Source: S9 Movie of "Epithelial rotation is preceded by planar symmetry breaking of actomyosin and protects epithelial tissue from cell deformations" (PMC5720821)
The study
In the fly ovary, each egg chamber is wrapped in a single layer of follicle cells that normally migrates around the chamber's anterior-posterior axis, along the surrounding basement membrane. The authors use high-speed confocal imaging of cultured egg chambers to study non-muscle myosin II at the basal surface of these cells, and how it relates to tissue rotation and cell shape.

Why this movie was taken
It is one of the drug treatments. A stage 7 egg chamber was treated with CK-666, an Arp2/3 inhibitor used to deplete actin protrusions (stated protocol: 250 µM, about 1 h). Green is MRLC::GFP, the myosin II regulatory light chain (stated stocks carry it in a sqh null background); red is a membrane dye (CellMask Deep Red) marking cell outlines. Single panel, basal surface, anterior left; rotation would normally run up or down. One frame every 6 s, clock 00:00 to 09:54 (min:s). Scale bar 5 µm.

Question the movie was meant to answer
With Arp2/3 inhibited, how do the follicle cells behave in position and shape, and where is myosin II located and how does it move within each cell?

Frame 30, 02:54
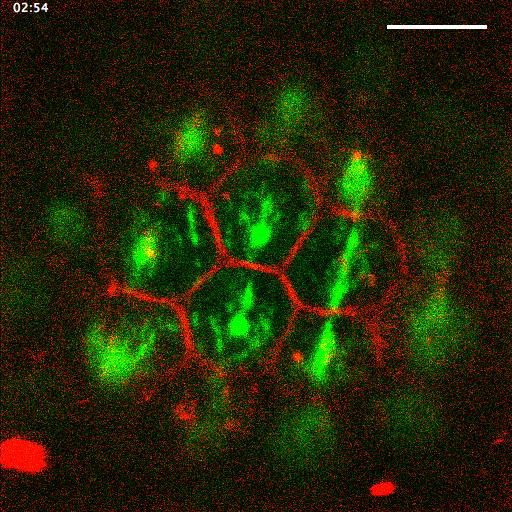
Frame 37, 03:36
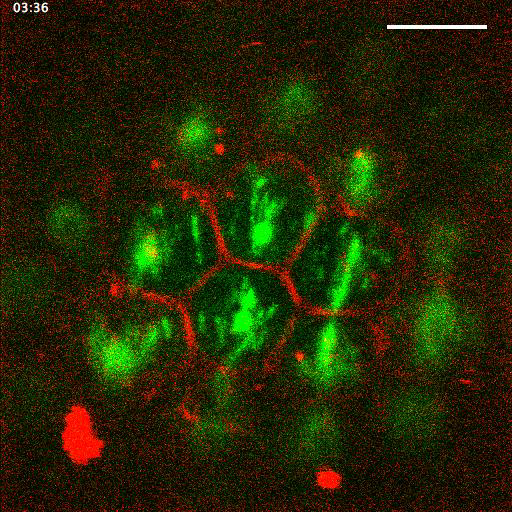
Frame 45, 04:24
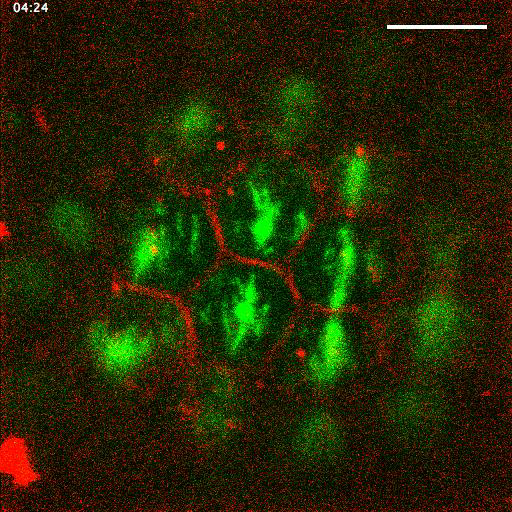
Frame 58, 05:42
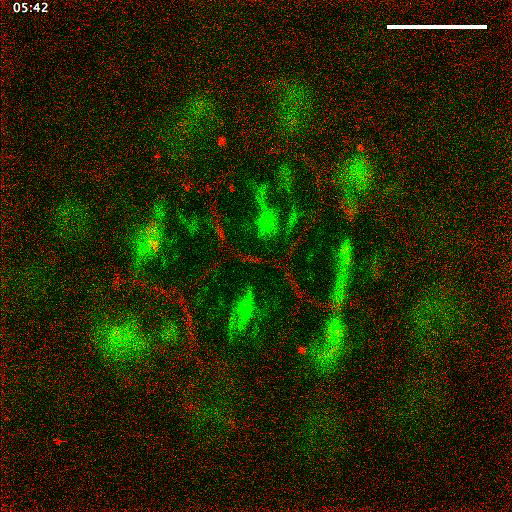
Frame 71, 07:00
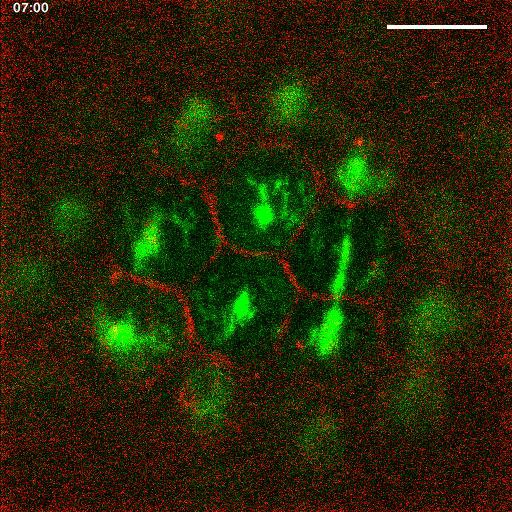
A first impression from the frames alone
Myosin bars in two cells meet tip to tip across one border and shorten from their far ends toward it. Seen: by about 02:06 the two bars touch the same point of the shared border and stay aligned to 09:54. Their free ends draw in with interruptions, and the border stays straight. Known: basal actin bundles are planar aligned and carry myosin II. Inference: the junction or a matrix adhesion at that point may pin both bars, so each contracts or disassembles only from its free end. Balanced pulls would explain the straight border. A lasting one-to-one register between cells suggests mechanical or signalling coupling that does not need Arp2/3-driven migration. Focus changes in the neighbour weaken the length estimates.

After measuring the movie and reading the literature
Paired myosin bars shrink toward a shared border
In one pair of neighbouring cells, in one egg chamber treated with an Arp2/3 blocker, myosin bars stayed lined up end to end across the shared border for about eight minutes while both appeared to shorten toward it; the other four borders measured in that chamber did not keep such a match.

The limits come first. This is one pair of cells in one chamber: 1 of 5 borders measured keeps a tip-to-tip match, and no second CK-666 movie exists. Whether the bars are anchored by adhesions, pull on each other or signal cannot be tested here.

Follicle cells carry parallel basal actin bundles with myosin II, lying across the egg chamber's long axis. The claim is that bars in two adjoining cells meet at one point of their border and shorten toward it.

The pattern is real. A kymograph shows both bars ending at the same membrane while their far ends draw in. Their bright points stay within 0.15 um in every frame measured. The other four borders manage this, with strong peaks on both sides, in 0-32% of frames; none of 62 deliberately mismatched border sides reaches 80%. The upper bar falls from 4.65 to 2.48 um and the lower from 3.48 to 2.28 um, at uneven rates. The upper bar is the better evidence: it stays sharp, and a dark notch inside it also moves to the border, which suggests contraction along its length. The lower bar is weaker, because its cell comes into focus meanwhile. Green also falls tissue-wide, and bar lengths follow the trend of other cells.

Coupling is suggested but not established. Detrended lengths correlate at 0.58, above a time-shift control (95th percentile 0.35), yet another cell reaches 0.48 and neighbours share focus. A random shift would match these bars about 5% of the time, so one match in five borders needs no communication. The upper bar also began aligned with a third cell and lost that contact.

None of five other movies shows such a pair; two were measured (0 of 10 borders), three judged by eye. The source paper's figures show CK-666 only as roundness and rotation speed (others 35, 36, 39-43). Its legend says myosin moves to cell centres; this pair is an exception, with the border as fixed point.

The nearest result is PMC8610420: same tissue and drug, fibres with large end adhesions contracting from both ends to the centre. Cross-cell basal fibre networks are also known. What remains new is a mirrored, one-sided case seen once. The best reading is ordinary CK-666 stress-fibre contraction in two aligned neighbours. Imaging myosin with paxillin and E-cadherin in several CK-666 chambers, counting matched borders and cutting one bar would test a mechanical link.

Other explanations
1. Independent contraction, matched by chance (about 45%; overlaps the best explanation, which needs no communication). For: 1 of 5 borders is close to the 0.25 expected from a 5% chance per border (inference), and stable bars that match stay matched. The posterior/upper-right pair began aligned (r 0.83-0.92) and lost it as the bar's end withdrew. Against: 0 of 62 mismatched sides reached the same score, though most of those sides lack sharp bars.
2. True cross-border coupling (about 20%). For: detrended lengths correlate, r 0.58, above the time-shift control (95th percentile 0.35, maximum 0.42) and above other cells' areas (-0.22 to 0.48); tip jitter still correlates 0.73 after removing other landmarks. Against: one other cell reaches 0.48 with the lower bar; other cells' dots jitter together too (0.73-0.88); adjacent bars share local focus and drift; two slow series give few independent points.
3. Focus or bleaching only (about 10% for the upper bar, 40% for much of the lower bar). For: lower cell coming into focus, tissue-wide loss, display scaling. Against for the upper bar: a sharp edge and moving notch with bar brightness near constant.
4. One structure blurred across the border (under 5%). Against: the gap sits on the red border.

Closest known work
Nearest: PMC8610420 (opened by passages). Same: follicle cells, MRLC, CK-666, fibres with end adhesions that often contract from both ends to the centre and disappear; in migrating cells some contract rapidly from the rear. Left as new: one end staying at a border, with a neighbour's bar mirroring it, in one pair.
PMC7174421 (opened by passages): basal fibres linked across cells by intercellular filopodia, with mechanical coupling shown by laser cuts. Differs: no CK-666 and no paired shortening in the passages read.
PMC7961075 (opened by passages): review that places this network at stages 9-10.
PMC7263567 (opened by passages): integrins maintain basal fibres; no paired bars in the passages read.

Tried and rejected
Repeated or spliced frames: none evident. Drift of about 20 px handled by measuring from the border. Saturation 0.2-0.6% of pixels; bar cores unreliable. Tip co-movement as proof of coupling: rejected, other cells' dots also move together. Length trend r 0.96: rejected, other cells share the trend. First S3 border scores hit the tracker limit and were replaced with free tracking. T100 lengths before about frame 37 merge with the upper neighbour. A general claim about CK-666 cells: rejected, 1 of 5 borders.

